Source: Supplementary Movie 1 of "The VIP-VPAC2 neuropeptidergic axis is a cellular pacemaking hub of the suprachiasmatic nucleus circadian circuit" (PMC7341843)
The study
The authors work on organotypic slices of the mouse suprachiasmatic nucleus (SCN), the brain's main circadian clock. They ask what two of its cell groups, those making the neuropeptide VIP and those carrying its receptor VPAC2, contribute to timekeeping by the whole tissue.

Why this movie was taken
It is part of the basic description of the SCN, before the cell groups are manipulated. It shows an explant culture carrying the Per2::Luciferase reporter; brighter grey means more light emitted, reporting the level of the clock protein PER2. Slices were coronal, 300 µm thick, from mouse pups 8-10 days old. Single greyscale panel, no labels, clock or scale bar. The recording covers 5-6 days on a CCD camera; the methods give 1 h per image for this kind of recording, which fits the 140 frames, but the interval is not stated for this file. Any Cre line carried by this slice, the orientation and the scale are not stated.

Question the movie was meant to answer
How does the Per2::Luciferase signal behave over time, and how is it distributed across the slice, over several days in culture?

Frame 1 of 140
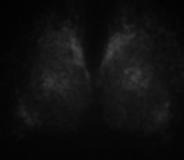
The suprachiasmatic nucleus is a paired hypothalamic clock, with one lobe on each side of the third ventricle, above the optic chiasm. In each neuron, CLOCK and BMAL1 activate the Per and Cry genes, and the PER and CRY proteins build up, repress that activation and are then degraded, a loop of about 24 hours. From other work, VIP neurons of the ventral core signal to VPAC2-bearing cells, many of them in the surrounding shell, and raise cAMP and Per expression there, keeping thousands of individual clocks coherent. This recording asks whether the isolated, unmanipulated network sustains that rhythm, and in what spatial order.

PER2 is low across both lobes now, probably near its daily trough, although one frame cannot separate a rise from a fall. The lobes flank a dark, tapering cleft, probably the ventricle, which would put dorsal at its wide end. PER2 is not uniform: it is highest in bands beside the cleft, with weaker patches within each lobe and toward the ventrolateral margins. The near mirror symmetry suggests regional differences in phase or expression. The medial bands could be early-rising dorsomedial cells, known to lead in other slices, cells still declining, or simply a denser or more strongly expressing population.

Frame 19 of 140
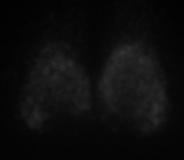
The SCN has run most of one PER2 cycle, so frame 1 caught the start of a rise, and the medial bands were early-rising cells rather than late decliners. PER2 climbed first in these dorsomedial bands beside the ventricle, then through the rest of each lobe ventrally and laterally, peaking near frame 10. By frame 13 it was falling, and it is now close to trough, about 18 h after the start if images are hourly. The residue lies along the lobe margins and ventrolaterally, while the dorsal tips and ventral centre have dimmed.

Both lobes follow a similar order, so this is a phase wave across coupled cells, not simply uneven expression. The wave probably reflects regional phase differences held in place by network signalling, though this movie cannot identify the signals. Because luciferase is fused to PER2, the steep fall probably combines repression of Per2 transcription by PER–CRY with CK1-driven proteasomal degradation of PER2, as known from other work.

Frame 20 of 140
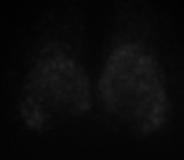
PER2 is still being cleared faster than it is replaced across both lobes, so the tissue has not yet turned into its next cycle. The medial bands, dorsal cap and lobe interior have all dimmed since the last frame, and no region has clearly begun to rise.

The loss is uneven. The ventral centre is now nearly empty, most obviously in one lobe, leaving a faint ring around it, while both ventrolateral patches keep relatively more PER2. Because these patches are paired, they probably hold cells running late in the cycle, though higher baseline expression or slower PER2 turnover would look similar. The empty centre may belong to the VIP-rich core, but without a cell marker this is only a guess, and low expression there could explain it as well as phase. The faint medial rim could be the tail of the old cycle or the base of the next.

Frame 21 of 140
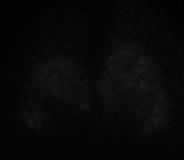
PER2 is still falling across both lobes, but the loss is now small, so the tissue is probably settling into its trough. This is about 11 h after the frame 10 peak if images are hourly, roughly the half cycle expected of a 24 h clock. Low PER2 should also mean that PER–CRY repression is lifting, letting CLOCK–BMAL1 restart Per2 transcription; protein would lag that by hours, so a restart could be under way unseen.

The medial rim beside the ventricle has faded along with the rest, which favours the tail of the old cycle over the base of the next. The remaining PER2 sits in the paired ventrolateral patches and in the dorsal and central part of each lobe, while the ventral centre stays nearly empty on both sides. That persistence fits late-phase cells or higher baseline expression. Signal is too close to the detection limit to read single cells.

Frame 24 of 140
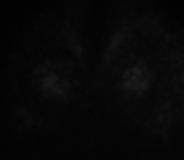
The SCN is turning into its next PER2 cycle, and the dorsomedial cells lead again. PER2 begins to climb beside the ventricle in both lobes by frame 23 and forms distinct bands by frame 24, while the ventrolateral patches are still clearing. Low points are therefore staggered, with some cells restarting synthesis as others finish degrading the previous cycle's protein. The ventrolateral fade favours late phase over high baseline expression there. The bands repeat the pattern of frame 1 but are only about a third as strong, so frame 1 caught a later stage of the rise and the true cycle is longer than the 23 frames between them.

A compact central cluster in each lobe holds its PER2, then gains about a tenth, as its surroundings empty. Its mirror-paired position suggests a distinct group of cells, probably with different timing or a higher trough level than the bulk of the nucleus; slow PER2 turnover alone would not produce a gain. Without a marker, it cannot be assigned to VIP or VPAC2 cells; whether it falls while the medial bands rise will help decide.

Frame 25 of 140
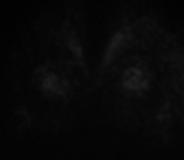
The dorsomedial cells are now clearly accumulating PER2, with synthesis outpacing degradation, which confirms that the next cycle has begun there. The bands beside the ventricle strengthen in both lobes within one frame and now nearly match the central clusters. The band in one lobe also becomes more continuous toward its ventral end. That could be the phase wave reaching later cells, or simply cells already rising that have crossed the detection limit. Most of the tissue between band and cluster is still near trough, so the restart is regional. The two lobes restart almost together, as a shared phase order would predict.

The central clusters have not fallen as the medial bands rise; they hold steady or gain slightly. This makes a slowly clearing remnant of the old cycle less likely, and favours cells with a different phase or a sustained PER2 level. Only their behaviour through the coming peak can separate those. The ventrolateral patches remain faint, with no clear upturn.

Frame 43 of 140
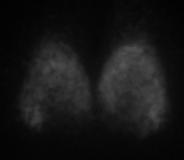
The SCN has completed a second full PER2 wave, so the isolated network is sustaining its rhythm. The dorsomedial bands led through frame 28 and peaked near frame 32, while the rest of each lobe followed, with the lateral flanks and ventrolateral patches last. PER2 across the nucleus peaked around frame 36, roughly 26 h after the first peak if images are hourly. The early dorsomedial cells had lost about a third of their PER2 by frame 37, when lateral tissue was at its highest. Clearance then swept both lobes in about six frames, probably as PER–CRY repression cut synthesis while degradation continued.

The ventrolateral patches again hold PER2 longest, having risen and peaked with the cycle, which supports late phase there. The central clusters, prominent in the trough, became about a tenth dimmer than their surroundings at the peak and near level with them again by frame 43. They peaked with the bulk tissue, so they are neither steadily high nor clearly early; a high trough level with a smaller relative swing fits better. The ventral centre rises slightly ahead of the average lobe, reaches a lower peak and empties early, so both amplitude and phase contribute to its emptiness.

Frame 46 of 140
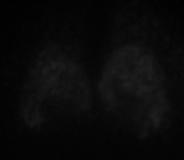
The SCN clears most of its remaining PER2 in three frames and approaches its second trough. The largest drop comes first and the losses then shrink, as expected when degradation removes a dwindling pool with little new synthesis; the dim signal is too close to background for a reliable half-life. The pattern resembles frame 21, 25 frames earlier, so the trough, like the peak, is recurring about once a day if images are hourly.

Regional order is also repeated. The dorsal cap loses its prominence and the ventral centres are nearly empty, while the ventrolateral patches decline but still stand out, again consistent with late phase. A small central patch in one lobe now stands out where tissue was relatively dim at frame 43. It has become brighter than its neighbours by losing less PER2, not by clearly rising. That could mean synthesis is restarting early there, or that clearance is slower. The medial bands show no upturn yet.

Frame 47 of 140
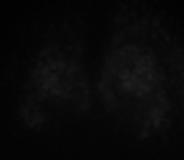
The SCN is settling into its second trough, with PER2 still slipping slightly in most of the tissue while the central clusters hold theirs. The dorsal cap, lateral flank and ventrolateral patches have all faded since the last frame, but the central patch seen in one lobe is nearly unchanged and a neighbouring spot is slightly more distinct. With the surroundings emptied, a matching cluster now stands out in the other lobe too.

Paired clusters also stood out in the first trough, around frame 24, so this looks like a recurring property of these cells. Since they were relatively dim during the preceding fall, slow PER2 clearance alone explains them poorly; synthesis there is probably restarting early, offsetting degradation. A definite rise is not yet visible, and the signal is too weak to resolve single cells reliably. The medial bands remain low, with no upturn; a repeat of the first cycle at about 25 frames would bring theirs within the next few frames.

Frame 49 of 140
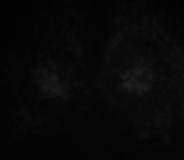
The SCN turns into its third PER2 cycle, with dorsomedial cells again the first part of the bulk tissue to restart. A thin band beside the dorsal ventricle strengthens in one lobe, and a weaker patch appears at the matching place in the other, mostly by frame 49. This is about 25 frames after the equivalent bands at frame 24, so phase order as well as period is being preserved. New synthesis there now probably exceeds degradation. More ventrally along the same medial margin, PER2 is still falling, so this is a local restart rather than a general brightening.

The lobe interiors and ventrolateral patches continue to clear, again consistent with later phase ventrolaterally. The paired central clusters keep their PER2 and stand out more sharply as their surroundings empty. Any gain within them is too small to separate from noise and compression, but their persistence further favours ongoing or early-restarted synthesis. Their cell type remains unknown.

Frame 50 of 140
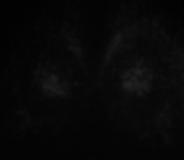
The dorsomedial cells of both lobes are now accumulating PER2, so the third cycle is established there on both sides. The band beside the ventricle strengthens and becomes more continuous in the lobe that led, and the weak patch in the other lobe turns into a recognisable band within one frame. The second lobe therefore lags by little, if at all. Each band also tapers further ventrally, along a margin where PER2 was still falling at frame 49. Later-phased cells may be joining there, or cells already rising may only now have become detectable.

The same strengthening and ventral extension appeared at frame 25, so the restart repeats in both timing and place. The network is probably holding these phase relationships stable, though the movie does not show which signals do so.

The central clusters, still the strongest signal in the slice, also gain about a tenth in this frame while the tissue around them barely changes. Their synthesis therefore now probably exceeds degradation too, ahead of most of the lobe. The ventrolateral patches remain faint with no upturn, and most of the tissue between band and cluster is still at trough.

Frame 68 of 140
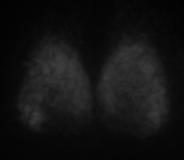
The SCN has run a third PER2 wave and is clearing it, with the network keeping its period and broad phase order. Dorsomedial cells lead through frame 53, and by frame 56 most of both lobes has followed. PER2 is highest around frame 61, about 25 h after the second peak if images are hourly, but this peak is about 14% lower than the second. By frame 62 the dorsal medial edge is fading and the ventral centres have begun to fall, while lateral and ventrolateral tissue is still at its height. Clearance then removes most signal by frame 68, probably as PER–CRY repression cuts synthesis and degradation continues.

The central clusters rise clearly by frame 53, then merge into the lobes. Around the peak they are about a tenth dimmer than their surroundings, and nearly level by frame 68. They turn up slightly early but peak with the bulk tissue, which again fits a high trough level and small relative swing rather than steadily held PER2.

The ventrolateral tissue is not one group: an outer rim brightens by frame 53, whereas the late signal at frames 65–68 lies slightly more medially and runs about a frame later, suggesting subgroups with different phases.

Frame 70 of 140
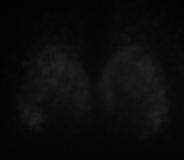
The SCN is still clearing PER2 across both lobes and nears its third trough. The drop from frame 68 to 69 is larger than the next, as at frame 46, 24 frames earlier, so the falling phase recurs about daily if images are hourly. Because the losses shrink as the pool shrinks, degradation probably dominates, with little new synthesis in most of the tissue.

The dorsal cap and medial margins lose much of their PER2 and the ventral centres are nearly empty, while the ventrolateral groups fade too but remain among the strongest signals, again fitting late phase. The central clusters of both lobes, level with their surroundings at frame 68, are now about a tenth brighter than them. They have lost less than their neighbours rather than risen, repeating the frame 46 behaviour. Early-restarting synthesis may be offsetting degradation there, or clearance may be slower. The dorsomedial cells show no upturn.

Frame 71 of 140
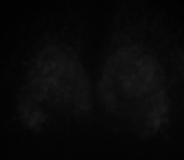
The SCN keeps draining PER2 as it settles into its third trough, with the medial margins and dorsal cap of both lobes dimmer than at frame 70. Degradation still outpaces synthesis in most cells, and the dorsomedial bands show no upturn. In the two earlier cycles they turned at about frames 23–24 and 49, so a similar period would put their restart a few frames ahead.

As the surrounding tissue empties, the compact central spots of both lobes stand out more clearly, now about a fifth brighter than their neighbours. The same contrast had developed at frame 46, 25 frames earlier, so these cells repeat their distinct behaviour each cycle. They are still losing PER2 themselves, only more slowly than the tissue around them, which could mean residual or early-restarting synthesis, or slower clearance. The ventrolateral groups fade but remain comparably strong, again fitting late phase: early and late cells probably share this trough.

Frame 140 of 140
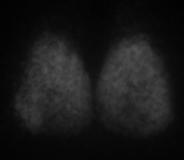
The SCN has run on through a fourth and fifth PER2 wave and is now clearing its sixth, five frames past the crest. Peaks fall near frames 86, 111 and 135 and troughs near 74, 99 and 124, so the cycle stays close to 25 frames, or 25 h if images are hourly. Each peak is lower than the last, the sixth reaching a little over half of the second. Substrate loss, fewer or weaker rhythmic cells, or looser synchrony within regions could all cause this decline. The lags between regions barely change, so it is not a breakdown of the phase order.

In each wave the dorsomedial bands peak about three frames before the nucleus as a whole, the ventral centres lead slightly, and lateral and ventrolateral tissue follows about a frame late. At frame 140 PER2 still fills both lobes but has dropped to nearly half its crest. The dorsomedial bands are down to about a third of their own peak and the ventral centres to about half, while ventrolateral tissue keeps about 70%. The central clusters stand out in every trough yet crest with the bulk tissue, so a high trough level sets them apart more than an early phase. The isolated network therefore preserves period and phase order for days, probably by coupling cells whose clocks stay offset rather than identical. Without markers, the movie cannot assign these roles to VIP or VPAC2 cells.

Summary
The SCN keeps time through coupled cellular clocks. From other work, CLOCK–BMAL1 drives Per and Cry, PER–CRY represses that drive, and PER2 degradation lets the cycle restart, while VIP acting on VPAC2 cells of the shell helps keep the circuit coherent [PMC7821861]. Here PER2 was already rising dorsomedially at frame 1 and then completed six waves, peaking near frames 10, 36, 61, 86, 111 and 135, with troughs near 23, 49, 74, 99 and 124. The spacing is about 25 frames, or 25 h if images are hourly.

Each wave began beside the dorsal ventricle, where PER2 peaked about three frames before the nucleus as a whole, and ended in the lateral and ventrolateral tissue about one frame after it. A dorsomedial start beside the ventricle is also known from other SCN slices [PMC3666084, PMC4159586]. Central clusters stood out in every trough and became slightly dimmer than their surroundings at the peak. The height of the wave fell steadily after the second cycle, the sixth peak reaching a little over half of the second. Period and regional order held throughout, and frame 140 shows the sixth wave clearing, dorsomedial tissue first.

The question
The movie answers both parts clearly in outline. Per2::Luciferase oscillates about once every 25 frames through six waves, with a stable period but a clear decline in peak height, by about 45% from the second to the sixth. The cause of the decline is not shown: substrate loss, fewer or weaker rhythmic cells, and looser synchrony within regions all remain possible. Signal is distributed across both lobes as a repeating phase wave. Dorsomedial cells lead (frames 1, 24–25, 49–50), most of the tissue peaks together (36, 61, 86, 111, 135), and ventrolateral cells clear last (19–21, 43–46, 68–70, 140). Period in hours and single-cell phase are answered only partly, because the interval is not stated and troughs lie near detection. The movie does not assign roles to VIP or VPAC2 cells.

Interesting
1. Paired central clusters stand out in the troughs (frames 24, 49, 74), turn up slightly before most of the tissue, yet peak with it (36, 61, 111). Their PER2 swings about 7-fold, against 11- to 12-fold in the tissue around them. They may be cells with a high PER2 floor, or a mixture of cells with different phases. I am confident that the pattern recurs, but unsure of its cause. Cell-resolved bioluminescence followed by VIP, GRP and VPAC2 staining of the same slice would test this.

2. The ventral centre peaks lower and both rises and falls slightly ahead of the nucleus as a whole, by a little over half a frame in every cycle measured; this is why it looks empty early (frames 20, 43). Fewer reporter-expressing cells, or a lower PER2 amplitude per cell, could explain the low level. I am fairly confident of the small lead and of the low level, less so of its cause. Longer exposures, normalised to cell number, would help separate these.

3. The ventrolateral tissue contains an outer rim (frames 53, 129) that rises about one frame before a later, more medial group (65–68). These may be subgroups with different inputs or coupling. My confidence is moderate, since the offset recurs but comes from one slice. Pixel-wise phase maps across several slices, with and without a VPAC2 antagonist, would test whether the offset is general and depends on VIP.

